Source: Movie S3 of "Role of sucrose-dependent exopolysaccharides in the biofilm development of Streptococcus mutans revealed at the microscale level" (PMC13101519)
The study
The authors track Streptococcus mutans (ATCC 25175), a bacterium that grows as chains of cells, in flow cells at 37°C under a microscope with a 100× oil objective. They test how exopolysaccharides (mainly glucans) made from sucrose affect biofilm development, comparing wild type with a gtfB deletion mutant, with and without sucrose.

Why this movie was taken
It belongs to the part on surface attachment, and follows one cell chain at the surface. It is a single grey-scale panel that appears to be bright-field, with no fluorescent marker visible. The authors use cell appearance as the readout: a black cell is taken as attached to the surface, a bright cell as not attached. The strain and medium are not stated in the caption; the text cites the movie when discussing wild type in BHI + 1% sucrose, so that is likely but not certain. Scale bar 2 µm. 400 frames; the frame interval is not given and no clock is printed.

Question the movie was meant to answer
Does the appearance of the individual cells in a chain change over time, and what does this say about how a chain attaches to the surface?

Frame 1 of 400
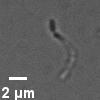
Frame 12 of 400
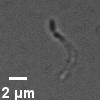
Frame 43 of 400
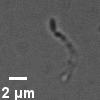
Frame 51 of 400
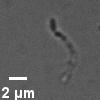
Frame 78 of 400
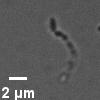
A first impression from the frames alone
A small dark feature stays almost fixed while the fourth cell moves past it, then projects as a spur. Seen: a dark dot lies on the concave side of the outer chain from frame 1, clear in frames 12, 35, 43 and 80. It merges with the patchy fourth cell around frames 93-160. From about frame 240 it reappears as a short spur at an angle to the cell (frames 251, 286, 331, 354, 377, 400). By eye it stays within about 0.2-0.3 µm of one place while the third-fourth joint moves several tenths of a µm outward. The notes do not describe it. A diffraction fringe should travel with its cell, so a fixed feature suggests something on the glass. Inference: it could be a particle, a wall remnant, a glucan deposit, a small cell seen end-on, or a contact site where the fourth cell is tethered. It also matters for the readout, because some of the fourth cell's early patchy darkness may be this object and not the cell settling. A localized tether would mean capture at a point rather than zipper-like spread.

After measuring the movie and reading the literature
Small dark speck beside a settling bacterial chain
In one settling chain of bacteria, a tiny dark speck really does sit beside the fourth cell, but it shifts as the chain settles and only later stays within about 0.2 µm, so it may be a stuck particle or attached material, and nothing shows that it anchors the chain.

What could not be tested comes first. The movie has one chain, no glucan label, no z-stack and no frames before the chain arrived. The feature's identity, its height and whether it bears load are unknown, and my test of whether it moves with the glass or with the cell was inconclusive.

A Streptococcus mutans chain lies on glass with its first cells attached and its outer cells raised and bright. Over about 33 minutes (400 frames at 5 s) the third and much of the fourth cell darken as they settle. The first reader saw a dark dot inside the bend that later becomes a spur on the fourth cell, and suggested something fixed on the glass.

The feature is there. It is a compact dark spot, far darker than the fringe on the other side, and from about frame 220-240 a one-sided spur cutting the cell's bright halo. A model with symmetric sources only along the chain leaves a dark residual at that place in 20 of 20 time blocks, and it is darker than every decoy position in 18 of 20. It fails in frames 201-240, and in several other blocks the margin is small. An off-axis object is therefore likely, though an optical cause is not excluded.

The claim that it stays put is only partly right. It moved about 0.3 µm, mostly in frames 26-55, just as the adjacent bead faded and the chain's end shifted; the background moved under 0.05 µm. From frame 41 on it stayed within about 0.2 µm (18 blocks), and in frames 60-160 it hardly moved while the third cell travelled about 0.3 µm. In frames 250-400, however, raw tracking gives a drift like the fourth cell's own.

My reading is an ordinary small particle or scrap beside the chain. Specks of that sort surround the wild-type sucrose chain in Fig. 1d. Material stuck to the cell, or fringe optics, remain rivals. The side point that part of the fourth cell's early patchy darkness is centred on this feature is fair, so the black/bright readout of that one cell needs care before about frame 180.

The paper uses this movie for anchor cells and does not mention the feature in the text passages, legends or figures I checked (Figs 1, 3, 5, S6, S7, S10, S11). The nearest known result is tethered adhesion of S. mutans to glass, inferred from vibration and force (PMC5491521). What is left as new is one unidentified speck beside one cell. A z-stack, labelled glucan and earlier frames would settle what it is.

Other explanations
(1) Material stuck to cell 4 (wall remnant, glucan tuft, tiny end-on cell), about 23%. For: shifts with the chain in frames 26-55; late raw drift like cell 4's. Against: its distance from the cell-4 axis seems to grow from about 4.1 to 5.5 px (derived), but localisation is coarse and the cell is growing.
(2) Optical: a fringe reinforced inside the bend, later a gap between the halos of cells 3 and 4, about 18%. For: early dot lies opposite the brightest out-of-focus bead and moves as that bead fades; the model assumes symmetric kernels and leaves residuals up to -31 elsewhere. Against: one-sidedness, and a residual at nearly the same place in both focus states.
(3) Surface-bound adhesive tether or glucan contact capturing cell 4, about 4%. For: adjacent to the settling cell and near-stationary later. Against: it moved while the chain settled; jitter correlations after frame 60 are weak (0.17-0.34) and no stronger for neighbours than clearly for distant cell 1 (0.18-0.34); no sign of load.

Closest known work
Nearest opened: PMC5491521, S. mutans and other cocci adhere to glass through multiple reversible tethers (vibration amplitudes 6-95 nm). Same: tethered adhesion of this species to glass. Differs: inferred from Brownian motion and AFM, no visible object.
PMC13101519 (source, opened): anchor cells and septal glucan patches; no single off-axis feature.
PMC5856753 (opened): adhesion foci at old poles of E. coli and P. aeruginosa; rods, force-measured.
PMC7070081 (opened): S. mutans settling and EPS-dependent growth at colony scale.
PMC13119075 (opened): S. mutans vesicles of about 80 nm promote early biofilm; a possible but untested deposit.
PMC8618110 (not opened): vesicle-bound glucosyltransferases.
Left as new: only that one unidentified speck lies beside one settling cell.

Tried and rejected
Fixed in place for all frames: rejected. Pure noise: rejected by contrast. Stage drift: unlikely. My first 0.13 µm late-stability figure: widened to about 0.2 µm when all 18 later blocks were fitted. First on-axis model with hand-drawn axes was poor, so axes were optimised and decoys and injections added. Jitter correlation to tell glass-bound from cell-bound: uninformative. Early jitter (frames 1-25) correlated in x with the adjacent bead (0.59) and cell 2 (0.61), but in y -0.20 and 0.44, so it is inconsistent. Cell-frame tracking of the spur depends on a growing cell's centroid. Checks failed and gave no data.

